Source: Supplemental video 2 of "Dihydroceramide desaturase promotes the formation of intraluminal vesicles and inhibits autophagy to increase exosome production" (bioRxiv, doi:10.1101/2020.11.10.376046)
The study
The authors express exosome markers in the dorsal half of Drosophila larval eye imaginal discs and look for labelled vesicles released by those cells. They use this to test whether Ifc, the fly dihydroceramide desaturase (an enzyme that makes ceramide from dihydroceramide), affects exosome production.

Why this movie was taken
It is the live-imaging control, to be compared with a disc over-expressing Ifc(WT)-mCherry. A living disc, dissected and kept ex vivo, expresses GFP-CD63 (green, exosome marker) and the control protein mCherry-CAAX; only green is visible in the two frames checked. In this system Dorsal-Eye Gal4 drives GFP-CD63 in the dorsal half of the disc. Single panel, spinning disc confocal, 40X objective. The methods give one image every 5 min for 80 min, but the file seems to hold more distinct frames than that, so its timing is uncertain. No clock, scale bar or orientation label is visible in those frames.

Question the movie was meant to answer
In a control disc, where are GFP-CD63 puncta seen, and do their number, brightness or position change over time?

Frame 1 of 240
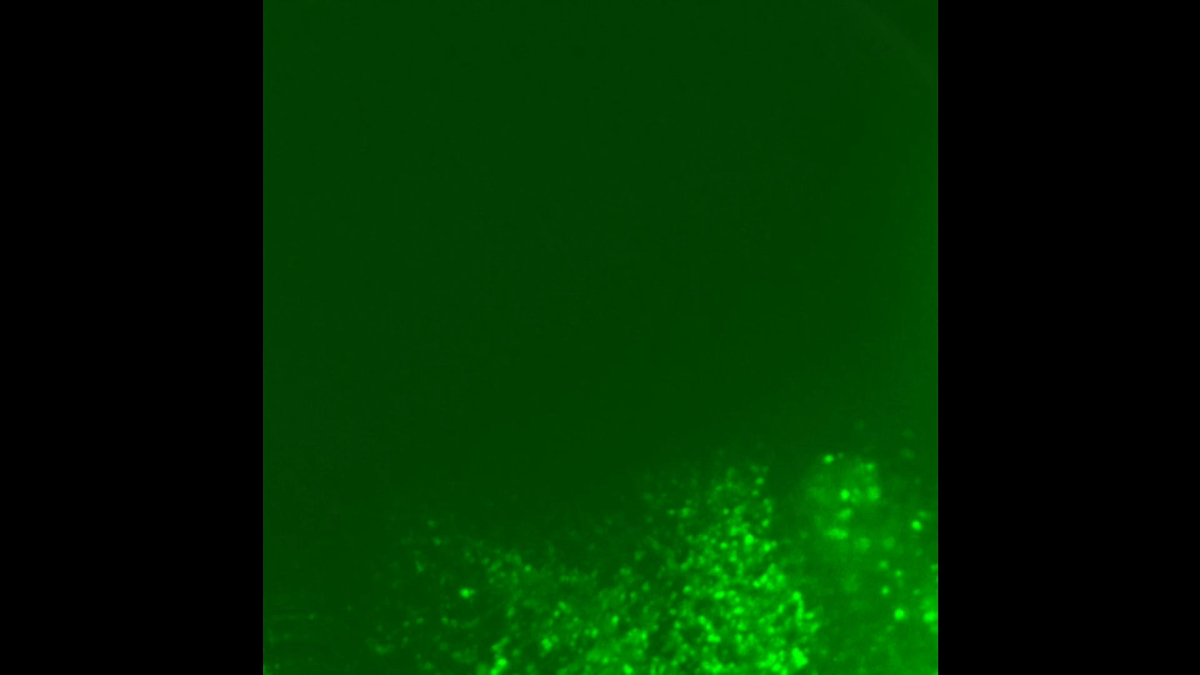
The dorsal cells of this larval eye disc are loading GFP-CD63 into vesicles. The disc is a folded epithelial sac, with a columnar layer that forms the retina facing a thin peripodial layer across a narrow lumen. CD63 is a tetraspanin that travels through the endosomal system and is sorted onto vesicles budding into multivesicular endosomes. If such an endosome fuses with the lysosome its contents are degraded; if it fuses with the plasma membrane they leave as exosomes. Ceramide promotes this inward budding in some mammalian cells, hence the interest in Ifc, which makes it. This control carries mCherry-CAAX instead of extra Ifc, so it should show baseline release and trafficking.

At the start, GFP-CD63 puncta crowd one region, presumably the dorsal Gal4 domain, and are probably mostly endosomes and lysosomes inside the producing cells. They thin out over a ragged border, and the large area beyond has no clear puncta; it is probably non-expressing ventral tissue, though without a marker for those cells some could be outside the disc or focal plane. Beside the dense field, fewer, larger puncta lie in a diffuse haze, perhaps peripodial cells or tissue at another depth. The few faint spots past the border could be secreted vesicles or dim expressing cells; one frame cannot distinguish them.

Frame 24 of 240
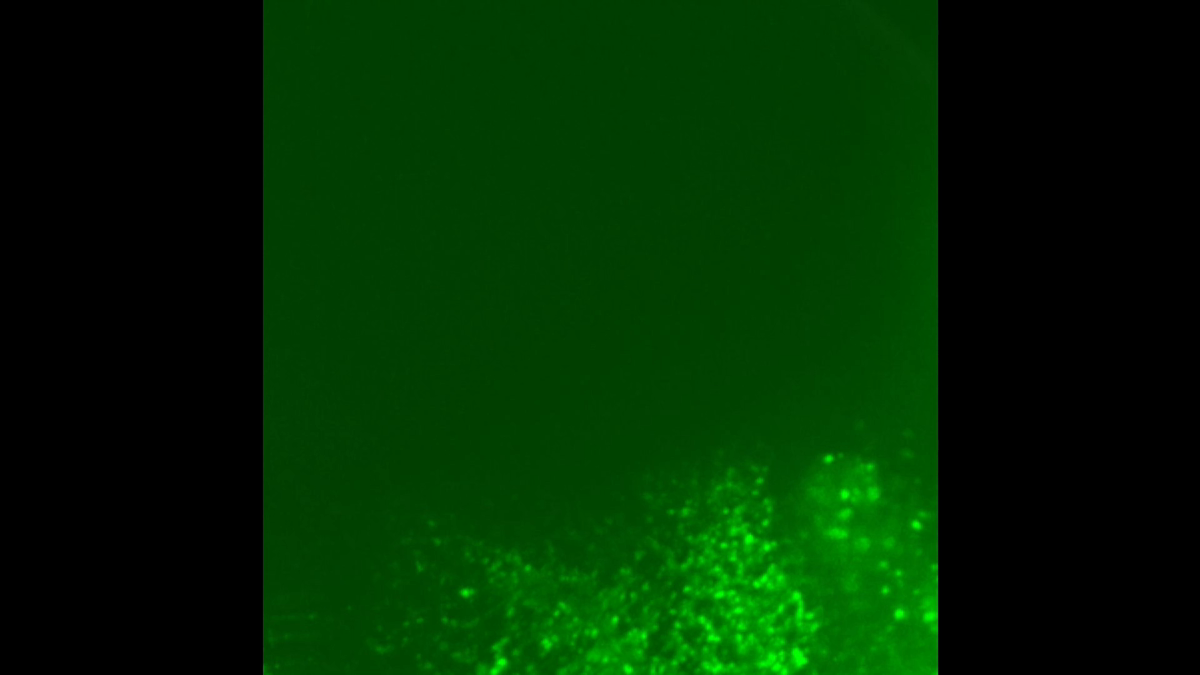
The GFP-CD63 compartments do not visibly change over this interval. The same puncta keep their positions and relative brightness, both in the crowded, presumably dorsal cells and among the larger spots in the neighbouring haze. No new puncta appear beyond the ragged border, and the faint spots there stay put, so nothing here shows release or spread.

That stillness is probably not biological. In other living cells, endosomes and lysosomes are carried along microtubules and shift within seconds to minutes, so a five-minute step should rearrange at least some of a field this dense. Most likely these frames repeat a single acquired image or span very little real time, and they cannot tell us whether the vesicles are immobile or whether secretion is low. They also do not settle whether the faint outlying spots are secreted vesicles or dim expressing cells.

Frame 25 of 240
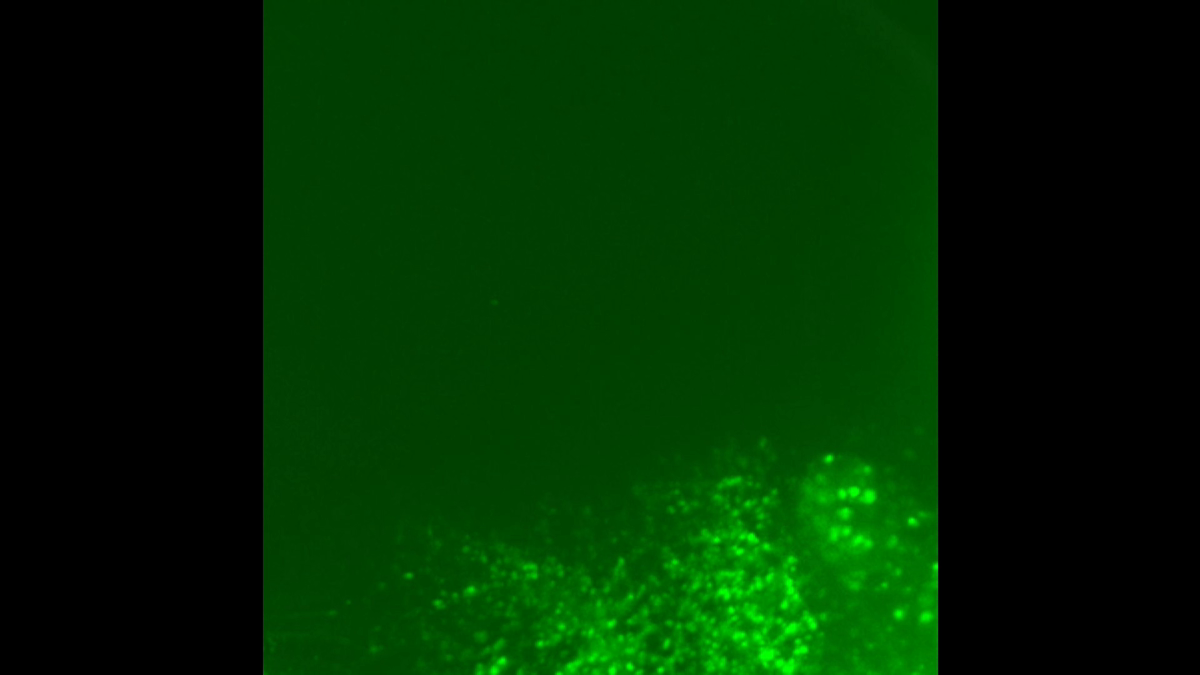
The producing cells are now visibly reshuffling their GFP-CD63 compartments. In the dense field, small puncta form a new pattern that can no longer be matched one to one, while the domain keeps its overall extent and ragged border. The sudden change after a static run supports the earlier guess that one image was being repeated, and fits motor-driven transport of endosomes and lysosomes over minutes.

The larger compartments in the neighbouring rounded haze move less. Several hold their places, so the disc has not simply slid sideways, while others have appeared or brightened beside them, forming a row and a cluster below. They may have moved, fused or gained cargo, but a small change in tissue depth could also bring them into focus.

Far beyond the border, one faint spot has appeared. It could be a secreted vesicle, but a single sighting cannot establish release. Its brightness does not set it apart: puncta as bright or slightly brighter lie past the far flank of the domain, as they did in the first image, and these could be outlying expressing cells or neighbouring labelled tissue. Near the border, no clear wave of puncta spreads outward.

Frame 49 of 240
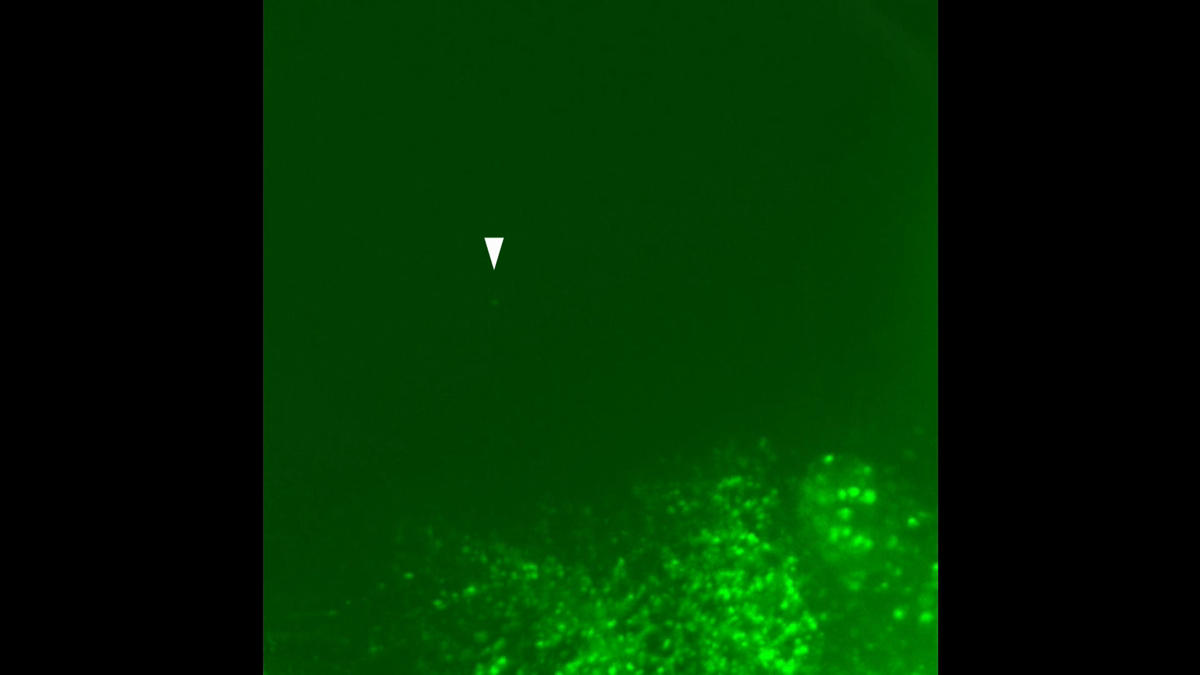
The disc shows no new GFP-CD63 trafficking here. Every compartment in the producing cells and in the neighbouring haze keeps its place, so this is almost certainly the same acquired image held on screen. The faint spot beyond the border persists only in that sense, which is not independent evidence that it stayed put.

The authors have added an arrowhead above that spot, evidently treating it as a candidate secreted vesicle. It was absent from the preceding image and has no trail of puncta leading back to the producing cells. That is compatible with release: a freely diffusing particle of about 100 nm could cover tens of micrometres in five minutes, so it need not be caught on the way. It could equally have drifted into focus, or be a vesicle already taken up by a receiving cell, or debris. Only its behaviour in the next distinct image can help separate these.

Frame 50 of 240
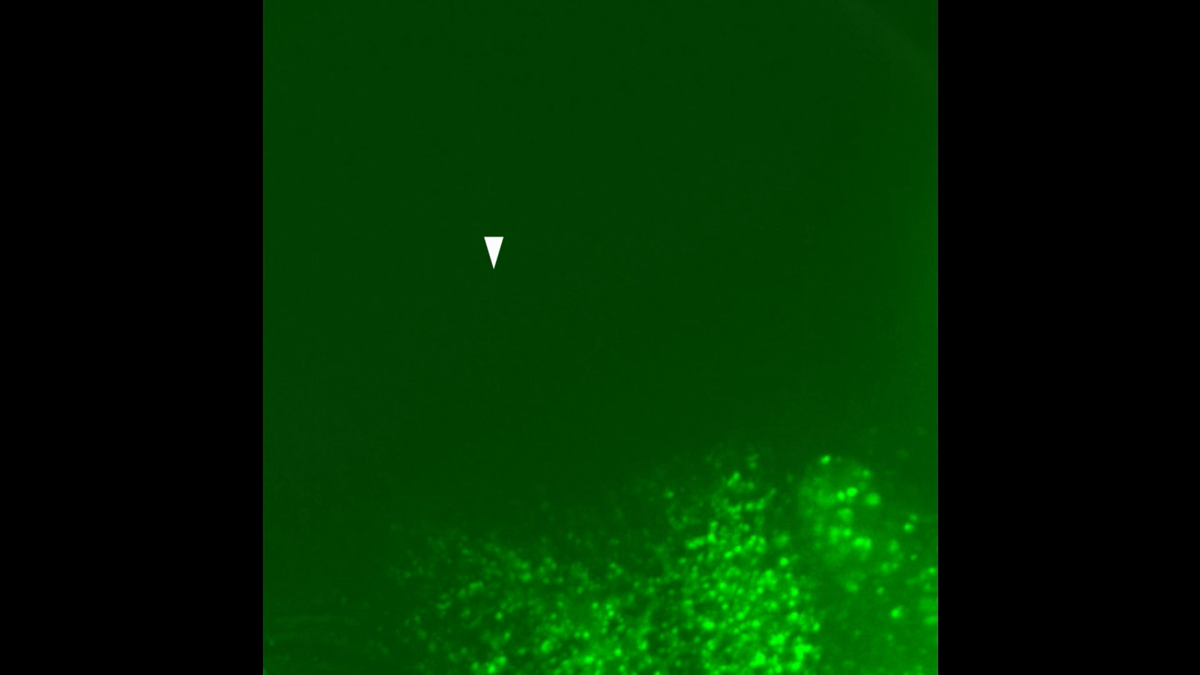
The producing cells have reshuffled their small GFP-CD63 compartments again in what is clearly a newly acquired image. Individual puncta in the dense field cannot be matched to the last one, yet the domain keeps its extent and overall brightness. This fits continuous endosome and lysosome transport without obvious net loss.

The large compartments in the rounded haze are much steadier. Most of the row and the cluster below are still recognisable, though the outermost member of the row is clearly dimmer and a diffuse one at its inner end is fainter too, so they are probably long-lived, slow-moving late endosomes or lysosomes.

The faint spot under the arrowhead is gone, and no punctum has replaced it in the wide unlabelled area. A comparable punctum does lie far past the opposite flank, where some were already present in the earlier images. Because the large compartments stayed in focus, a big shift of the whole disc is unlikely. The loss therefore weakens the idea of a vesicle held stationary in a receiving cell and fits a mobile particle, secreted or debris, though local focus or bleaching could also hide it. Sustained accumulation outside the domain is not seen.

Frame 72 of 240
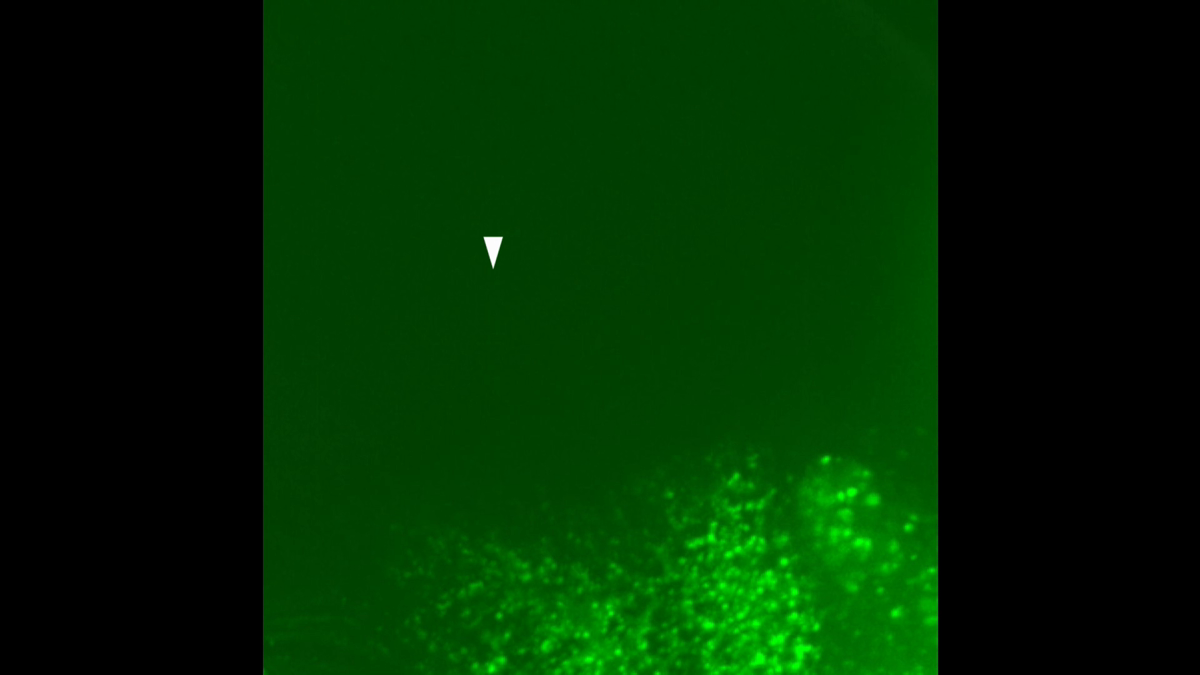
The disc shows no new GFP-CD63 trafficking over this interval. Even the small puncta in the producing cells, which rearranged at both earlier image changes, keep their pattern exactly, so this is almost certainly one acquired image held on screen. The apparent stillness therefore says nothing about vesicle mobility or secretion rate.

The site under the arrowhead remains empty, but that is still the same single observation of loss, not evidence of prolonged absence. The candidate vesicle has so far been seen in just one of three distinct images, which leaves secretion, drifting debris and a local focus change all open.

The pattern so far, with a new image about every 25 frames, suggests the file holds only around ten separate views of the disc. If they span the full 80 minutes, they would lie more than five minutes apart, giving released vesicles ample time to come and go unseen.

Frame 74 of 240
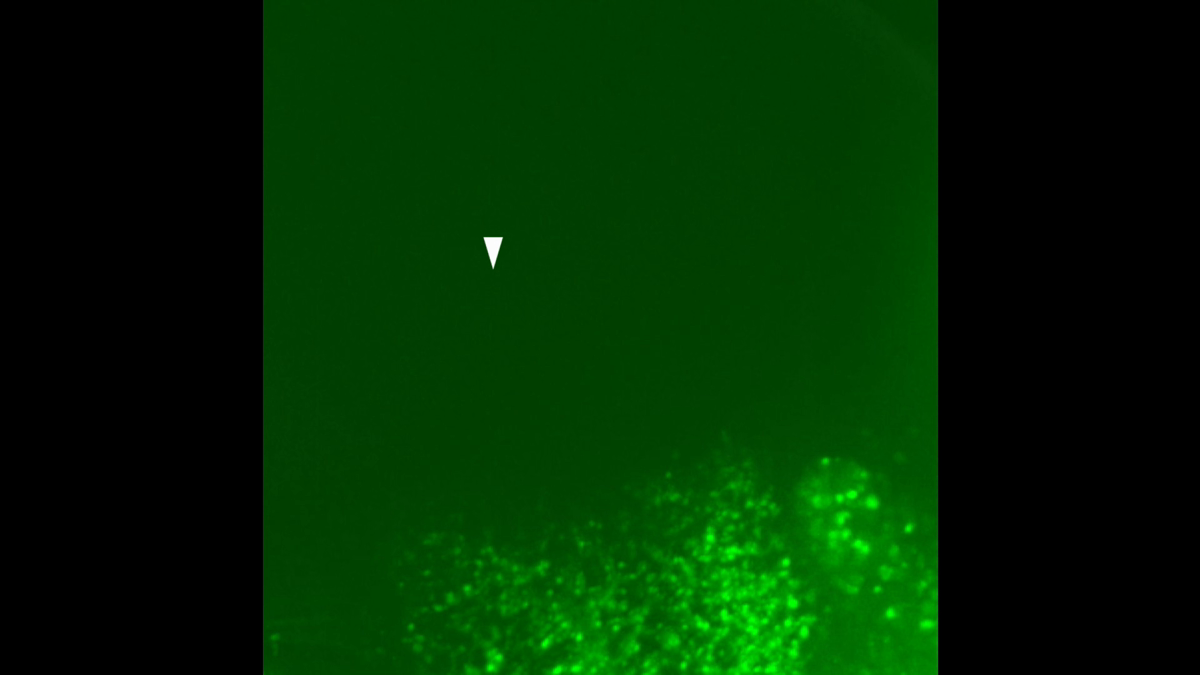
The producing cells have rearranged their small GFP-CD63 compartments again, in the fourth distinct image. Near the tip of the dense field, short rods and chains have given way to separate puncta. The rods could have been tubular endosomes, neighbouring vesicles blurred together, or compartments moving during exposure. The domain keeps its ragged border and overall brightness, so ongoing transport still shows no obvious net loss.

In the rounded haze, the large compartments keep their arrangement but have shifted together by a fraction of their width, partly toward the dense field, whose facing edge has drawn back the same way; slight drift or deformation of the tissue fits that. A compartment at the inner end of the row is now bright, and the outermost member, dimmer in the last image, has recovered. A small move in depth explains this better than degradation and replacement.

The arrowhead site is empty in a second independent image, so the candidate vesicle was transient there. Far to the side of the dense field, where dimmer puncta were already present in the earlier images, a pair now stands out, its brighter member exceeding the spot the authors marked. It could be secreted material, or an expressing cell or neighbouring tissue coming into focus. Puncta beyond the domain remain rare, without accumulation.

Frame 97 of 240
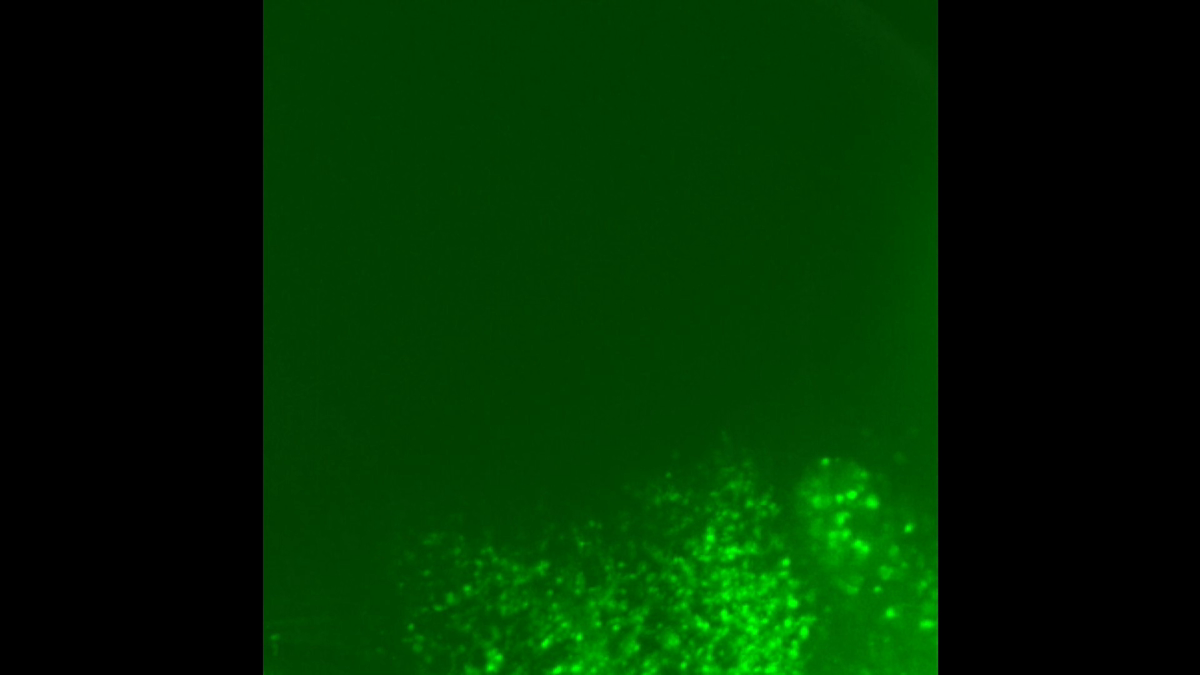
The disc shows no new GFP-CD63 trafficking over this interval. The small puncta in the producing cells keep the pattern of the fourth image exactly, as do the large compartments in the haze and the pair far to the side of the dense field. This is again almost certainly one acquired image held on screen, so it adds nothing about vesicle mobility, secretion or the identity of that pair.

Only the authors' arrowhead changes, shifting very slightly and then disappearing. No punctum is visible beneath it before or after, so its removal marks the end of their annotation rather than a vesicle being lost now. The candidate vesicle was already missing from the two most recent distinct images. Four independent views therefore show a control disc with dense, changing compartments inside its producing domain, one transient candidate far beyond it, and a few puncta at a site far to the side that recur from view to view and so may belong to labelled tissue rather than to released vesicles.

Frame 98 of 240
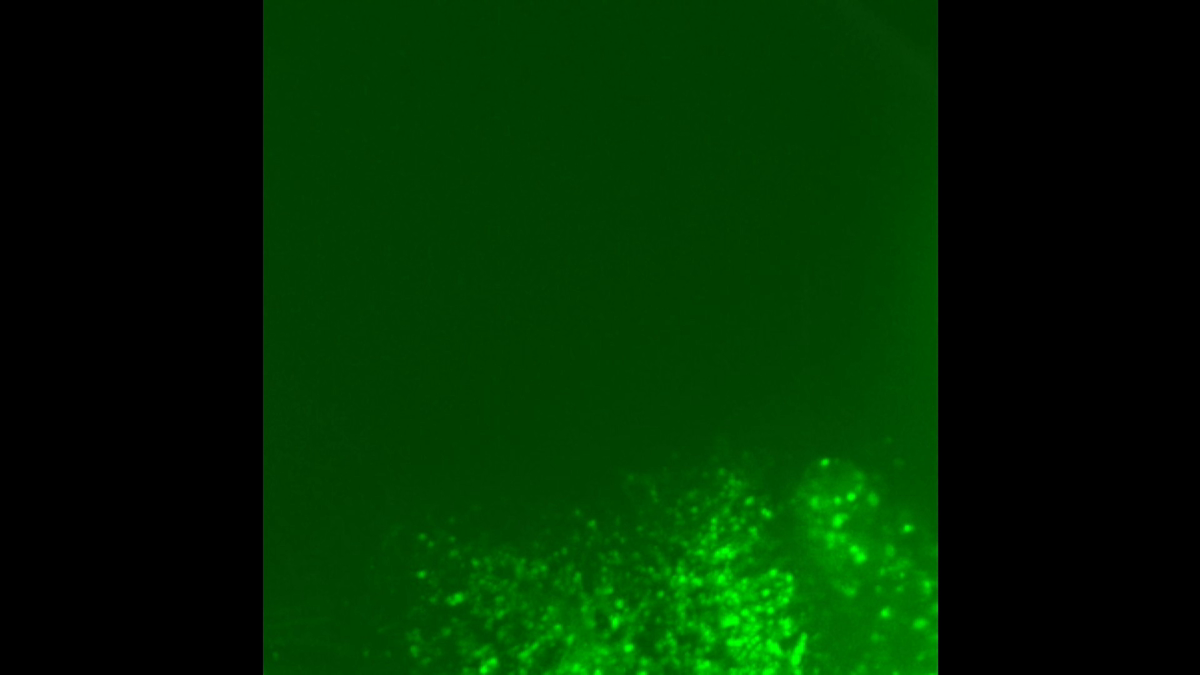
The producing cells have redistributed their GFP-CD63 compartments again, in the fifth distinct image. Beside the haze, puncta now trace a curved outline around a diffuse interior, perhaps vesicles lying near the edge of a rounded cell or fold. A bright rod has appeared just below it, possibly a tubular endosome or several vesicles run together.

The large compartments in the haze keep their arrangement, although the outermost member of the row is dimmer. Those farther down have moved slightly toward the dense field while the top one barely moves, so the tissue is probably deforming or tilting a little. I earlier credited the reshuffling mainly to vesicle transport; small changes in tissue shape and depth may also contribute.

Far to the side, the brighter member of the pair is gone, but a spot where its fainter partner lay is now stronger, so this site remains labelled rather than emptying. A stationary compartment in outlying tissue, moving slightly in depth, fits that at least as well as secreted vesicles coming and going. The few dim puncta past the haze, visible from the start, have shifted only slightly and probably belong to the tissue. Labelled material is still not accumulating beyond the domain.

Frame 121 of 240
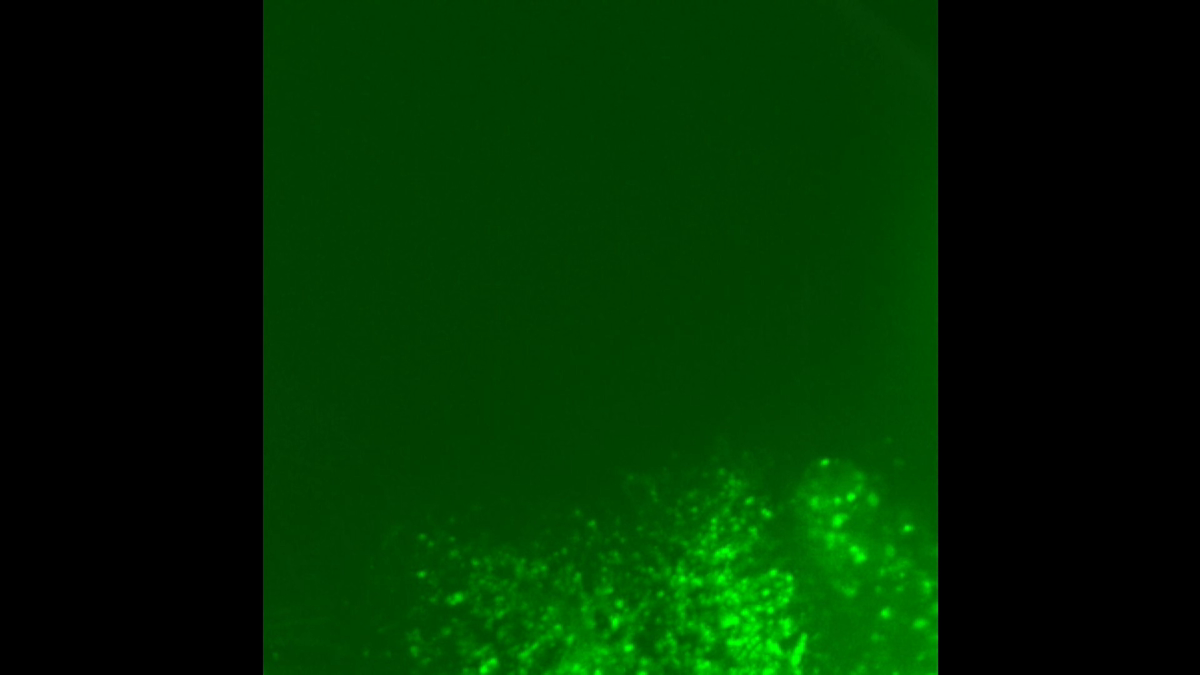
The disc shows no new GFP-CD63 trafficking over this interval. The producing cells keep every small punctum in place, including the curved outline beside the haze and the bright rod below it, and the large compartments in the haze are equally unchanged. This is almost certainly the fifth acquired image held on screen, so the rod's persistence does not show that it is a stable structure, and the stillness says nothing about transport or secretion.

The weak spot to the side and the few dim puncta past the haze also remain only as part of that image; whether they are secreted vesicles or dim cells is still open. Halfway through the file, the five independent views support frequent rearrangement inside the producing domain, through transport, tissue movement or both, without a visible build-up of labelled vesicles outside it. Such sparse sampling cannot exclude low-level release, especially of vesicles that are small, dim or quickly lost from the focal plane.

